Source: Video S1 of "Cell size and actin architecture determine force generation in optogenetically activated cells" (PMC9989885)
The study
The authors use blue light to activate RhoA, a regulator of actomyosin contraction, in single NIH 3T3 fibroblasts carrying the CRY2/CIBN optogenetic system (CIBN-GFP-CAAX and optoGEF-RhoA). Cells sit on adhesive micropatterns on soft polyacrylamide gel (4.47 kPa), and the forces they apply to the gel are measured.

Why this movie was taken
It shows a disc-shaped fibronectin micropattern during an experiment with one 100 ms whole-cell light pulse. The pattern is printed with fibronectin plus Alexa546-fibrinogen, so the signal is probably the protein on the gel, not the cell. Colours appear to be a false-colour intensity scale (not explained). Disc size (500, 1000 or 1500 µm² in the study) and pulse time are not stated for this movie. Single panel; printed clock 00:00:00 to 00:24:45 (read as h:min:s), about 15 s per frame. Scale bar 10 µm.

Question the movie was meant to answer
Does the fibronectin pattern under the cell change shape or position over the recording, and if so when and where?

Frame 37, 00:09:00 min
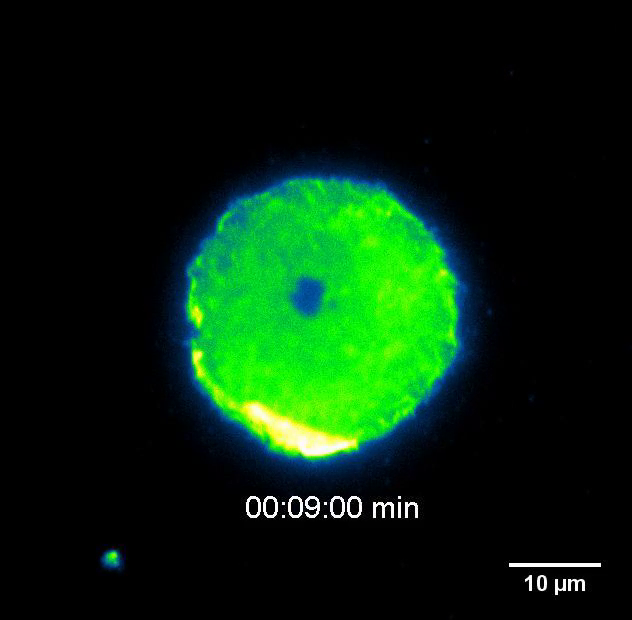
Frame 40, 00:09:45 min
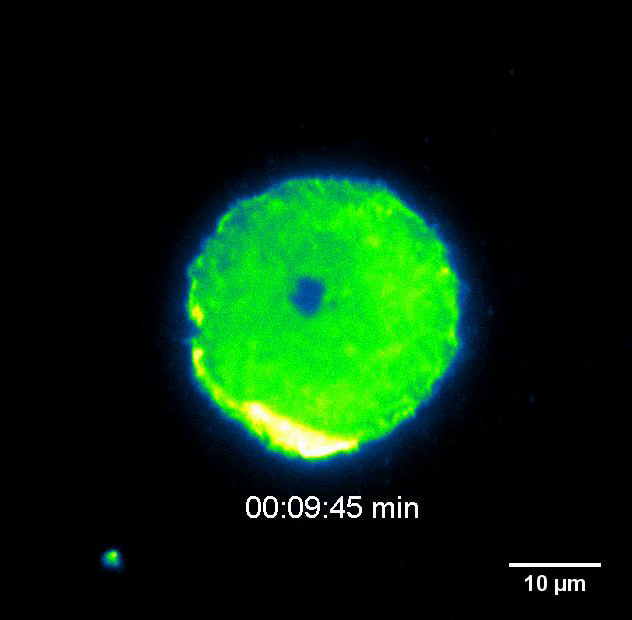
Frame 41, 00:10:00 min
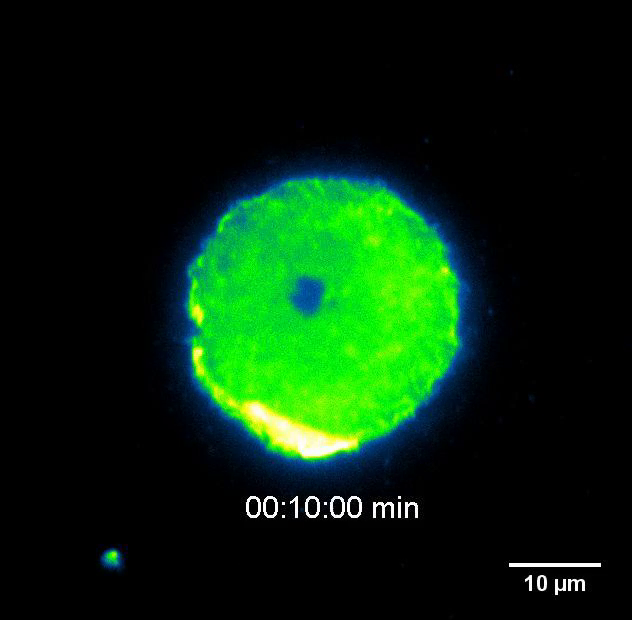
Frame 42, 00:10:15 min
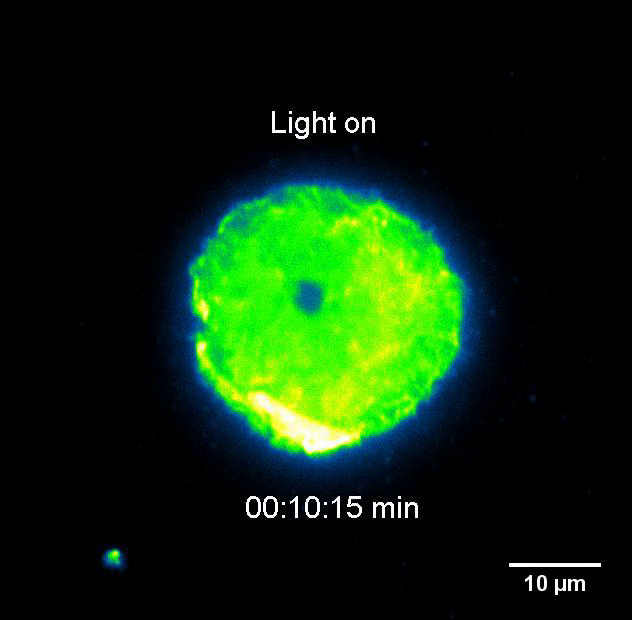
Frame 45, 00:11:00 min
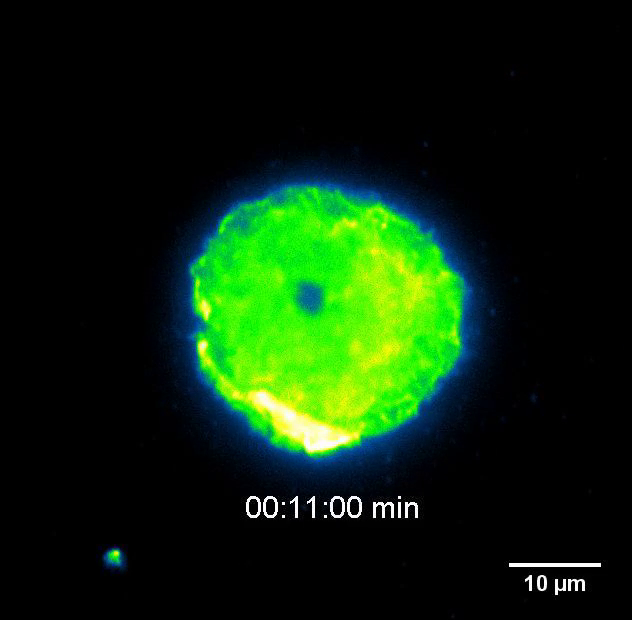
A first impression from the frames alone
About three quarters of the contraction happens within one 15 s frame interval at 'Light on'. The notes measure about 0.5 µm of the eventual 0.67 µm fall in mean radius between 10:00 and 10:15, followed by two minutes of slow creep. GEF recruitment, RhoA, ROCK and myosin acting in series would usually give a smoother rise over a minute or so. Inference: there may be a fast component, such as release of contractility already primed in tensed bundles or rapid cortical recoil, followed by a slower RhoA-driven build-up. Alternatively, the clock may hide a pause for photoactivation, so that the real interval is longer. Brightness also steps at the same frame, as a restarted acquisition would produce.

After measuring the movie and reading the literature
Cell contraction appears to jump between two frames
In one movie of one fibroblast switched on with blue light, the protein patch beneath it makes about three quarters of its inward squeeze between two consecutive frames; the paper's smooth average force curves suggest unrecorded time rather than an unusually fast cell, but no timestamp was available to prove it.

One test would settle this and could not be run: raw acquisition timestamps were not available. Everything below rests on one pulse in one cell in one movie.

What is seen. The printed patch is bound to a soft gel, so its shrinkage reports how hard the cell pulls. Tracking the patch's texture, mean strain goes from about zero at frame 41 (10:00) to -4.3% at frame 42 (10:15) and peaks near -5.6% about two minutes later. A second registration puts 77% of the change in that one interval, about 25 times the usual frame-to-frame scatter. Contours give only 49-59%, but are pulled outward by a 33% brightening of the patch. A separate speck on the gel also moves towards the cell, so this is not a display effect. Six of seven strongly moving sectors complete the same share, 72-80%.

What is inferred. The paper's mean curves, for three of three disc sizes, hardly rise in the first frame after the pulse and then climb smoothly; its supplement plots the same smooth mean and says discontinuous features are absent. Its fitted parameters predict 5-11% of peak at 15 s and 77% only at 71-123 s. With the pulse time free, the later frames fit best if frame 42 was taken 40-100 s after the pulse. The likeliest account, at about 60%, is that recording paused or frames were cut for photoactivation, and an even clock was stamped afterwards.

What speaks against it. The clock is regular, and on it the peak falls at about two minutes, as the text reports; a gap makes it three to four, though the paper also gives 3.43 min for discs. The fit improves greatly only with the 1000 µm² parameters and little with the 500 µm² ones, and the disc measures about 700 µm². If all kinetics are free, a no-gap fit is only modestly worse, though it needs activation in about 1.6 s against a published 13-33 s. The published curves are averages, and one cell may be quick: in the same optogenetic system, GEF recruitment takes under 10 s and tissue compaction is largely over in 40 s. None of the five other movies opened could test the point.

The brightness step is not a global exposure change (speck +3%); its cause is untested. The reader saw a real jump and named the right alternative. I favour hidden time, but cannot exclude a fast cell.

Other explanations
(a) Genuinely fast contraction in this cell, with or without primed bundles or recoil, about 27%; 15 s sampling cannot separate those mechanisms. For: printed clock, peak time on that clock, GEF recruitment <10 s and compaction mostly in the first 40 s in the same optogenetic system (PMC5309899). Against: activation 8-20 times faster than the paper's fits. The equal share in 6 of 7 strong sectors fits both (a) and a gap. (b) Pulse delivered earlier than labelled but within recorded frames, about 3%: no contraction precedes frame 42; the island was slowly expanding. (c) Focus, exposure or stage artefact, about 5%: the speck's integrated light rises only ~3% while the island rises 33%, and the motion is two-poled, reversible and reaches the speck. Against dismissing it: the whole image also shifts ~1.2 px in x at this frame, several times its usual rate; this fits a gap, a stage touch or asymmetric pulling. Remaining ~5%: other. The brightness step itself is unexplained: area loss gives ~9%; bleed-through of mCherry-tagged GEF is possible but untested.

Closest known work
Nearest: PMC9989885 (opened; source): same cells and pulse; smooth mean rise, t_act 46-79 s, tau_act 13-33 s; no one-frame jump. PMC5309899 (opened at passages): same optoGEF-RhoA in MDCK; recruitment <10 s, traction plateau after ~1 min, compaction mostly in first 40 s, repeated pulses. PMC5477492 (opened at passages): local RhoA activation, rapid strain-energy rise, plateauing ramp and return to baseline, 20 s frames. PMC10511242 (opened at passages): one frame per minute, too slow to test. Left as new: only the one-frame share in this single movie, which hidden time would explain away.

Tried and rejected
Threshold contours as the main measure: biased by the brightness step, kept as the lower bound. Arrow and heat-map sums in mmc3, 4, 6, 7: no visible pulse response, not evidence either way. Global exposure step: rejected by the speck. A first combined registration run returned no output and was rerun in smaller form. Image drift as a clock for the gap: uneven, and mixed with gel pulling, so not used.

